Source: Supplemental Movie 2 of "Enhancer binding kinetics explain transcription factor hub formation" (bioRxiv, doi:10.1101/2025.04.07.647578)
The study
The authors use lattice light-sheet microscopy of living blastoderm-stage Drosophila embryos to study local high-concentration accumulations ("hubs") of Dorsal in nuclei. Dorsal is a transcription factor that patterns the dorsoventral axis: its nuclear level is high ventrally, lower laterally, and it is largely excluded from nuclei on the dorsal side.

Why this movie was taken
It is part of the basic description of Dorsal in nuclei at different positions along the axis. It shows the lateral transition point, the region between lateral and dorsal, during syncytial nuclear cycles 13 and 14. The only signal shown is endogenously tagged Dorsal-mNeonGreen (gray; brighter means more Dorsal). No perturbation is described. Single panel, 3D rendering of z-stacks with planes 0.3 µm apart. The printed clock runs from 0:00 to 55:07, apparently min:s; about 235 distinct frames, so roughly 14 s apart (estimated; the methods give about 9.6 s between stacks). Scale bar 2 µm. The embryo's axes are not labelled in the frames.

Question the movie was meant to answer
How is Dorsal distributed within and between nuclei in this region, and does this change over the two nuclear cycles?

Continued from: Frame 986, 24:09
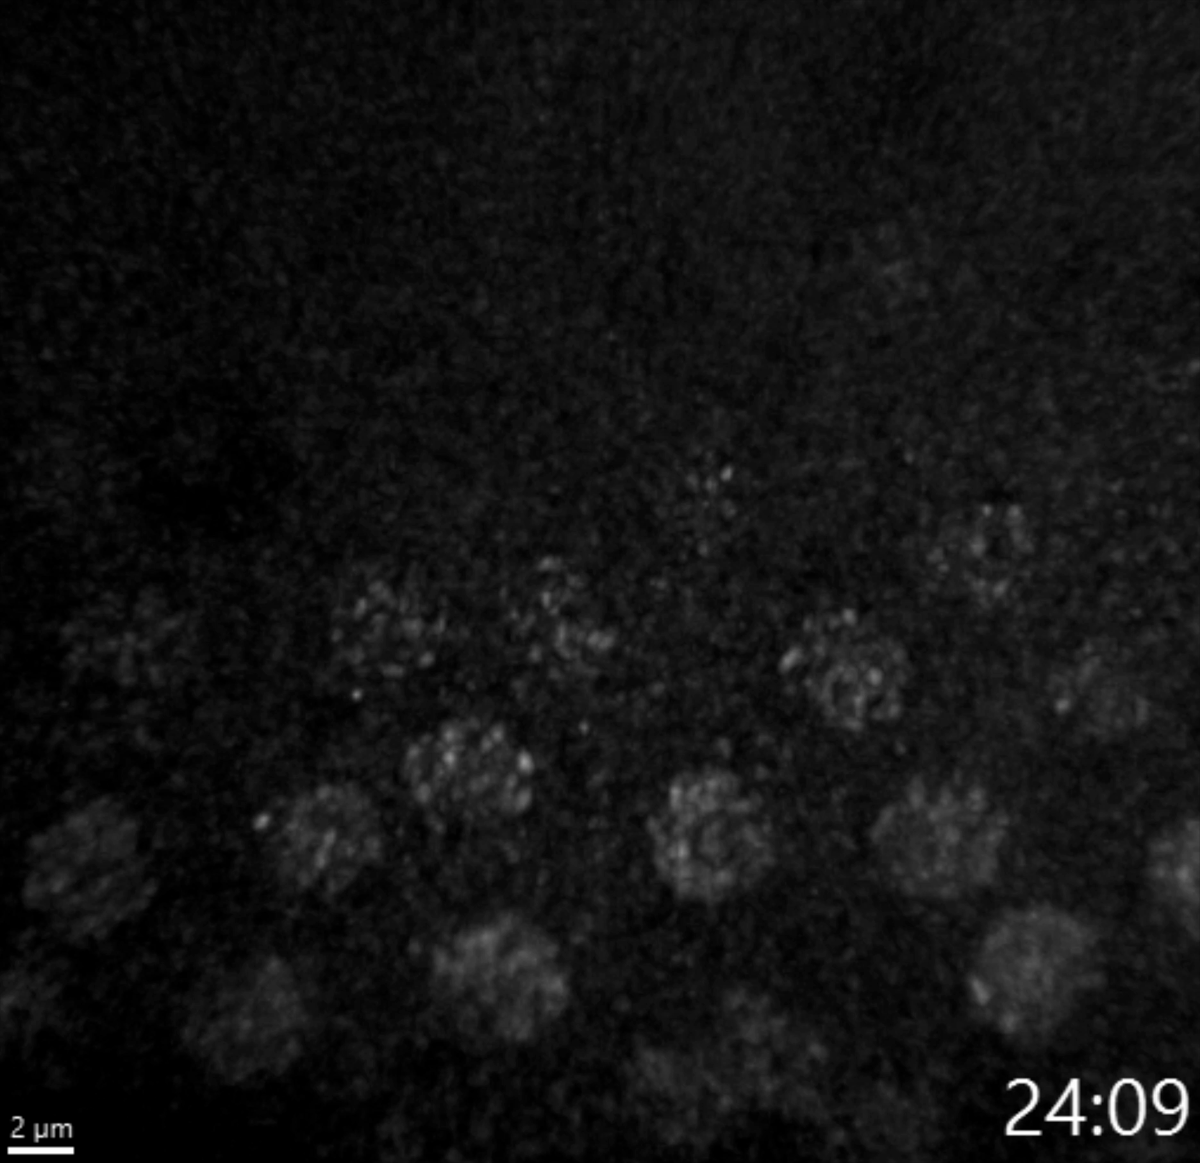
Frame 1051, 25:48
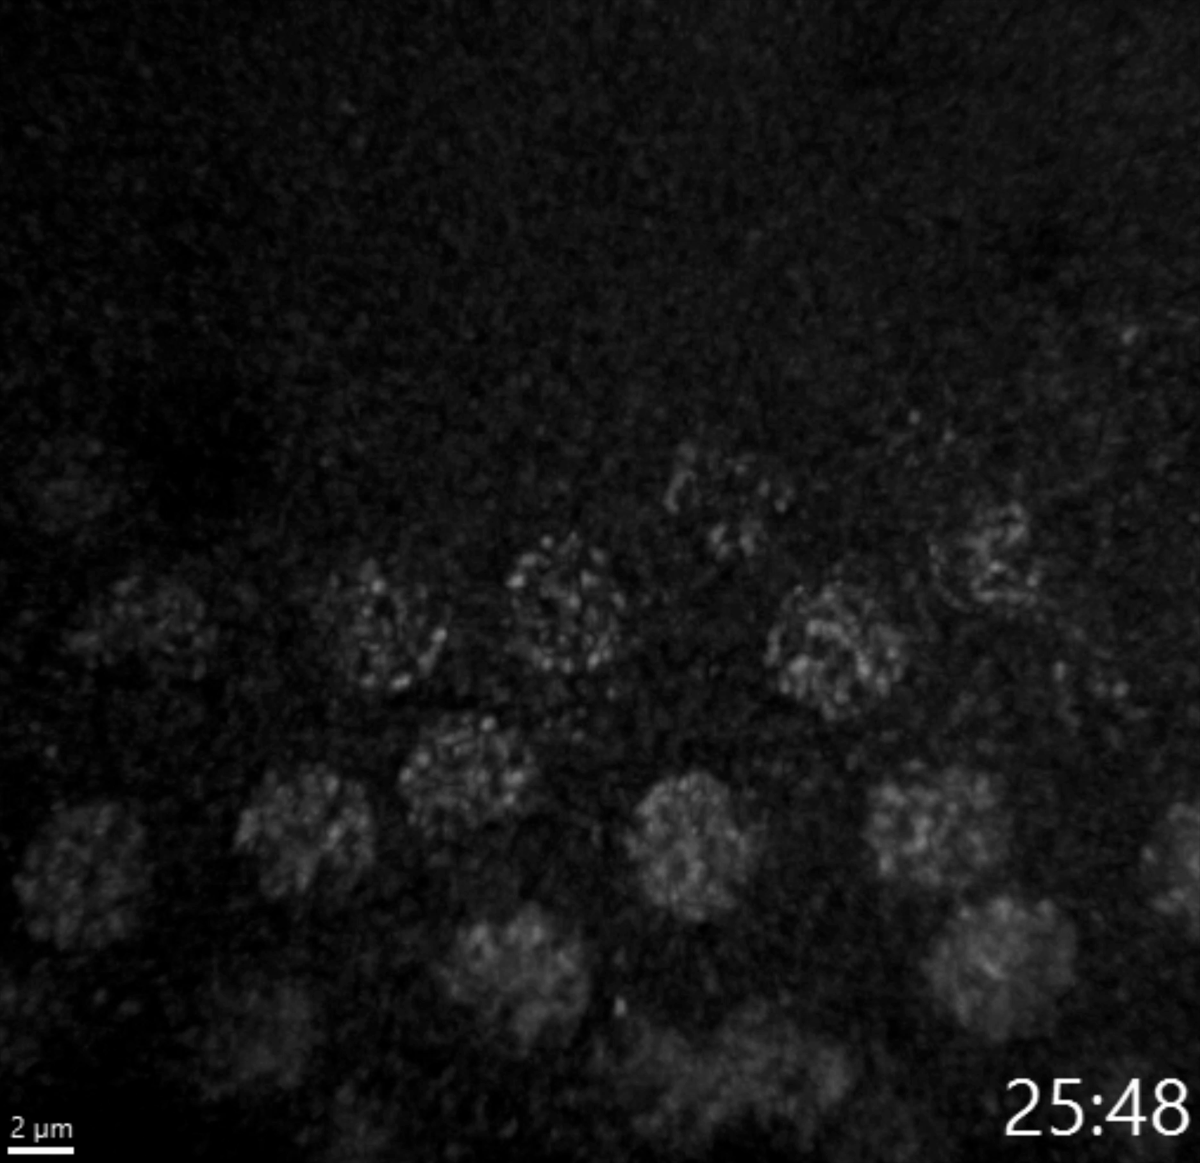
The cycle 14 nuclei keep growing and are still gaining Dorsal, more slowly than before 24:09. The clearer ones widen from about 4 to 4.5 µm while the cores of several lower and right-hand nuclei brighten by roughly 10–20%; the sparser margin nuclei stay about level. Rising concentration in a growing volume means that net import continues, and it is strongest where nuclei were already best filled. The graded boundary stays put: lower nuclei are broadly filled, while those at the upper margin are now outlined by specks and short strands around dark gaps. One that showed only a few specks at 24:09 is now a recognisable nucleus. Farther up, none is resolved as either filled or depleted.

Hubs within this pool appear short-lived. One margin nucleus has a standout spot at 24:53, 25:15 and 25:26, in a different place each time, and none at 25:48; a neighbour nearer the lower edge shows one only at 25:26. Dorsal may be clustering and dispersing within tens of seconds, or a hub may be moving; noise and nuclear rotation could contribute. The dark gaps may be chromatin or other regions that Dorsal enters poorly.

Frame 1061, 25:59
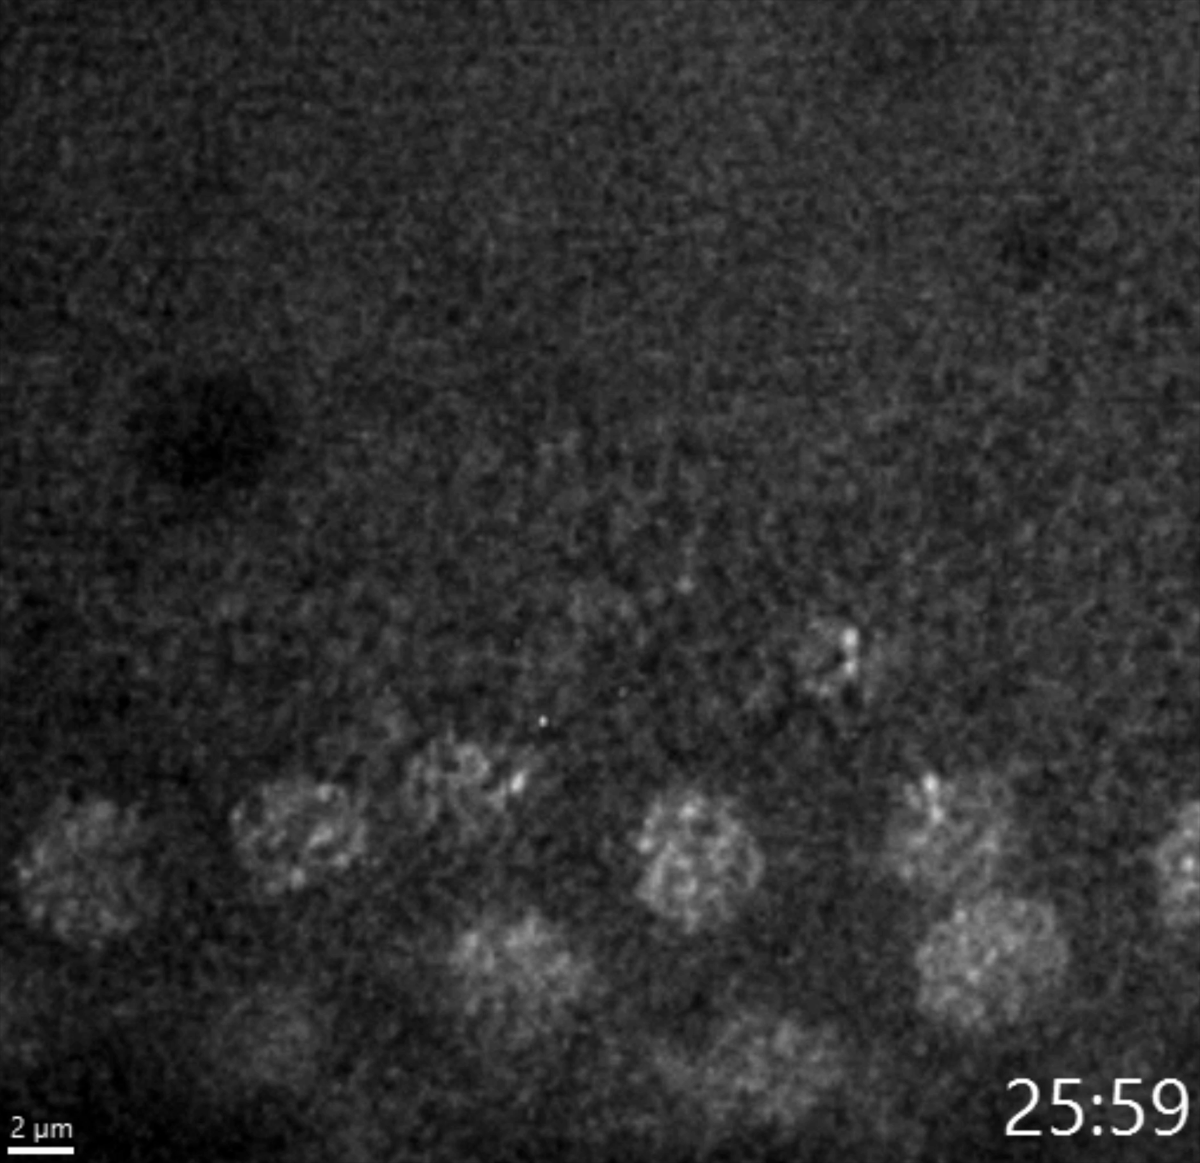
The nuclei themselves probably did nothing unusual in these 11 s; this single stack looks incomplete or faulty. Nuclei in the lower rows stay in place, at much the same size and still filled with Dorsal. Along the upper margin, several nuclei vanish together and one shrinks to a small remnant, while even the nucleus-free cytoplasm farther up becomes about three times brighter and fine detail is lost. Export could hardly empty or shrink margin nuclei so selectively and so fast, mitosis is unlikely this early in cycle 14, and neither would brighten the whole field. The stack probably lacks the planes that hold most of the margin row; a brief shift in depth alone would not raise the cytoplasm this much.

The view therefore says little about the gradient, except that margin nuclei lie at a different depth from the lower rows, so part of their sparse look may come from being cut by the volume. The round dark area farther up, about 4.5 µm wide, is the Dorsal-poor body seen since before the nuclei re-formed, which makes a Dorsal-excluding nucleus unlikely and a yolk or lipid body more likely.

Bright spots stand out in the remnant and in two nuclei below it, but in so altered a stack they should not be counted as new hubs.

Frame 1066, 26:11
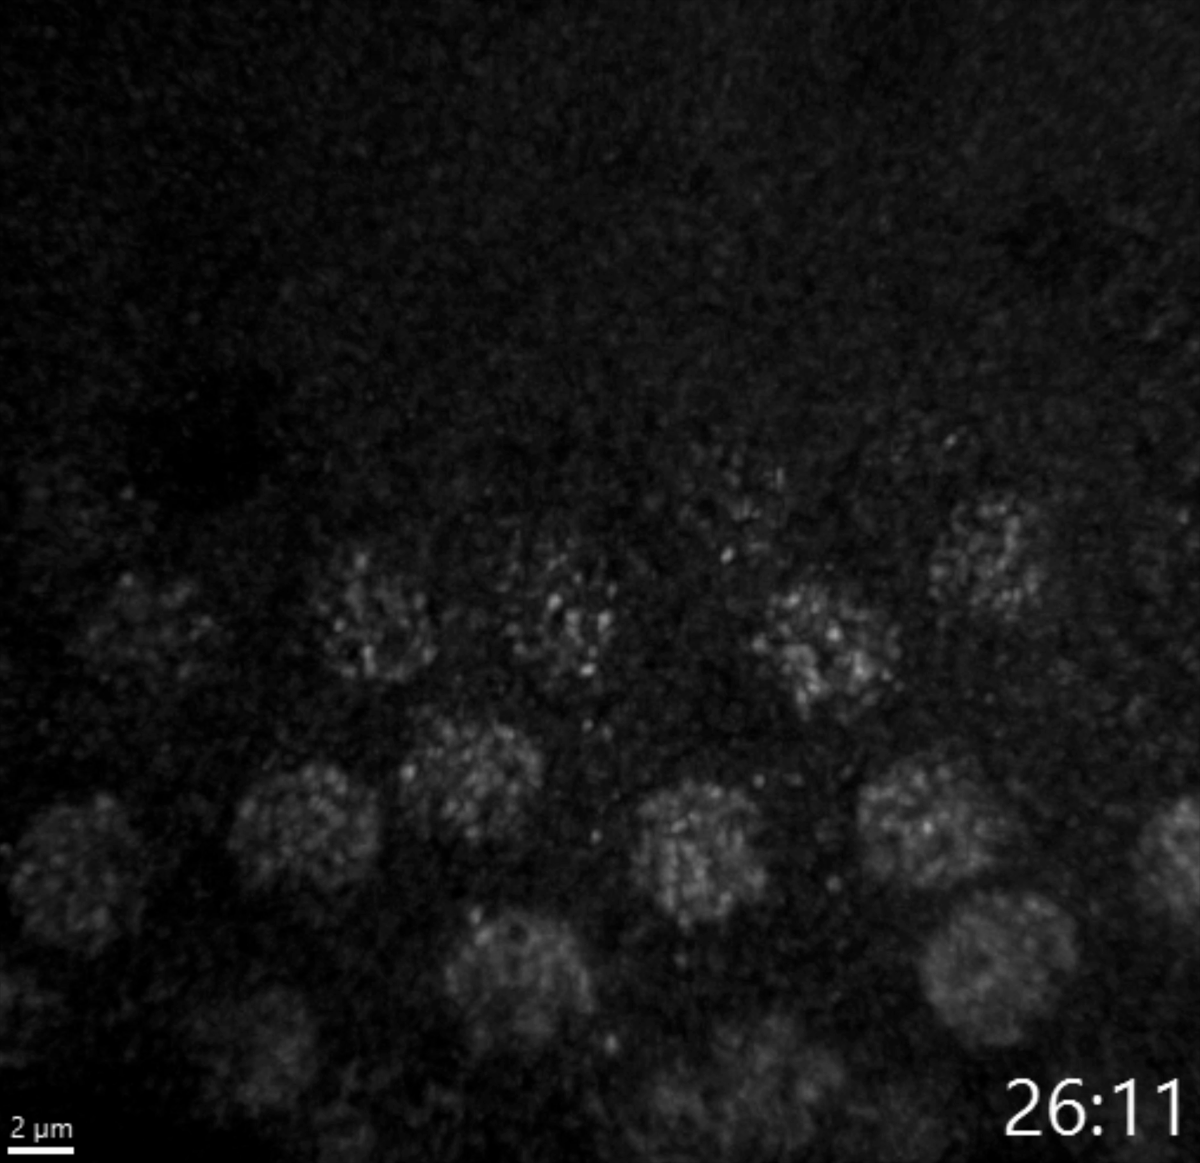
The nuclei are still in early cycle 14 with their Dorsal retained, and the scene at 25:48 is restored. The margin nuclei that vanished at 25:59 are back within 12 s, in a row at nearly full size, and both nuclear and cytoplasmic brightness return to within about 5% of their earlier values. The small remnant is again a nucleus about 4.3 µm wide, and the lower nuclei have hardly moved. Neither import nor regrowth could do this so fast, so the change at 25:59 belonged to that one stack, not to the embryo.

With the margin row sampled as before, the gradient again looks real. Lower nuclei are evenly filled, margin nuclei are made of specks and short strands around dark gaps, and just beyond them only loose specks mark what may be a further nucleus. Curvature of the embryo could still contribute.

The standout spots of 25:59 cannot be matched now: the former remnant holds several specks instead. Because that stack was faulty, this says nothing firm about hub lifetime. The round Dorsal-poor body farther up stays in place, unaffected by the nuclei around it, as expected of a yolk or lipid body.

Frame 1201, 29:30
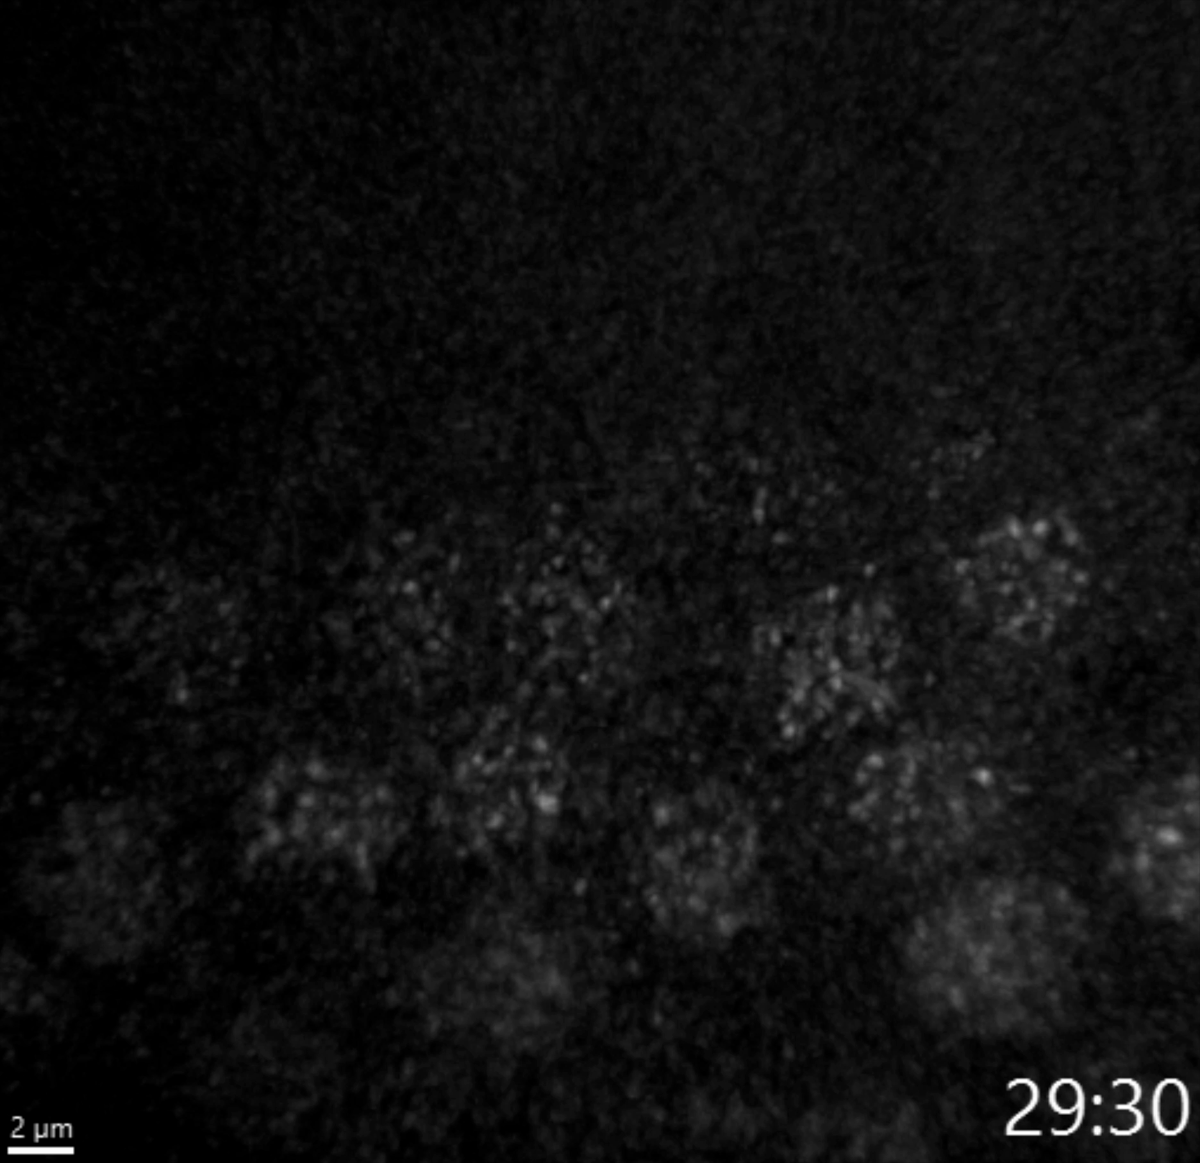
The cycle 14 nuclei are still growing, while the whole signal dims and Dorsal's distribution looks patchier. The large, well-filled nucleus near the lower edge widens from about 4.8 to just over 5 µm by 28:56, although its edges then blur. The evenly filled look retreats downward: second-row nuclei, smooth at 26:11, gradually break into specks and dark gaps, most clearly by 29:30, while the left part of the margin row thins to scattered specks. Growth could dilute Dorsal faster than import replaces it where Toll signalling is weak, but two facts speak against this as the main cause. The nucleus-free cytoplasm farther up dims by about a fifth, as much as the nuclei on average, and the lowest nuclei fade most while the right-hand margin nuclei nearly hold their level, the reverse of what weakening Toll signalling would give. A change in depth or bleaching explains that better, so smooth or speckled texture alone is not a safe readout of axis position.

Standout spots sit at the rims of two upper nuclei at 26:44, 27:17 and 28:23. None clearly persists in place to the next view about 33 s later, which fits short-lived hubs, though movement out of view remains possible.

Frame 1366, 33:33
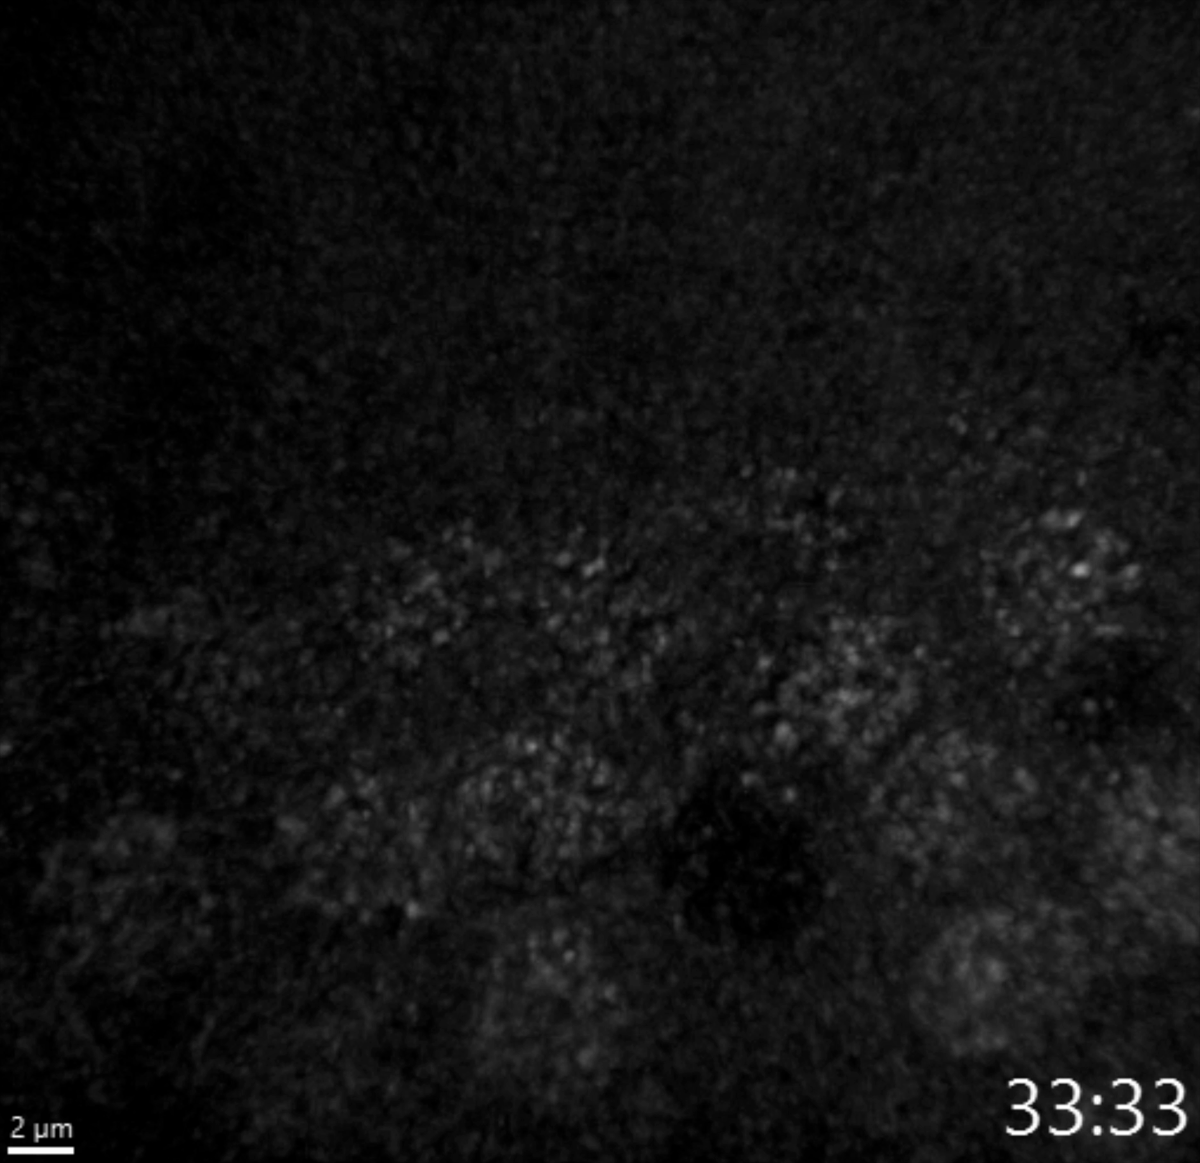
One nucleus in the second row stops behaving like its neighbours: it loses its Dorsal and its place becomes emptier than the cytoplasm. Filled at 29:30, it fades to scattered specks by 30:14, nearly matches its surroundings by 31:31, and is replaced by a dark, round region about 5 µm wide that sharpens through 33:33. Net export could do this over minutes, but a general drop in Toll signalling should empty nuclei farther up first, and those stay speckled. The nucleus may instead be sinking inward, as cortical nuclei that lose their anchorage are known to do (PMC13197460), or a Dorsal-poor yolk body may be moving into its place. A second, fainter Dorsal-poor body sits beside the right-hand margin nucleus over the same minutes, so such bodies do come among the nuclei here. Without a nuclear marker these cannot be separated.

The other nuclei mostly keep their Dorsal, but stand out less as the cytoplasm looks hazier. This may be net loss where import and export nearly balance, or a depth change. Specks persist in the margin nuclei, so clustering outlasts the weakening contrast.

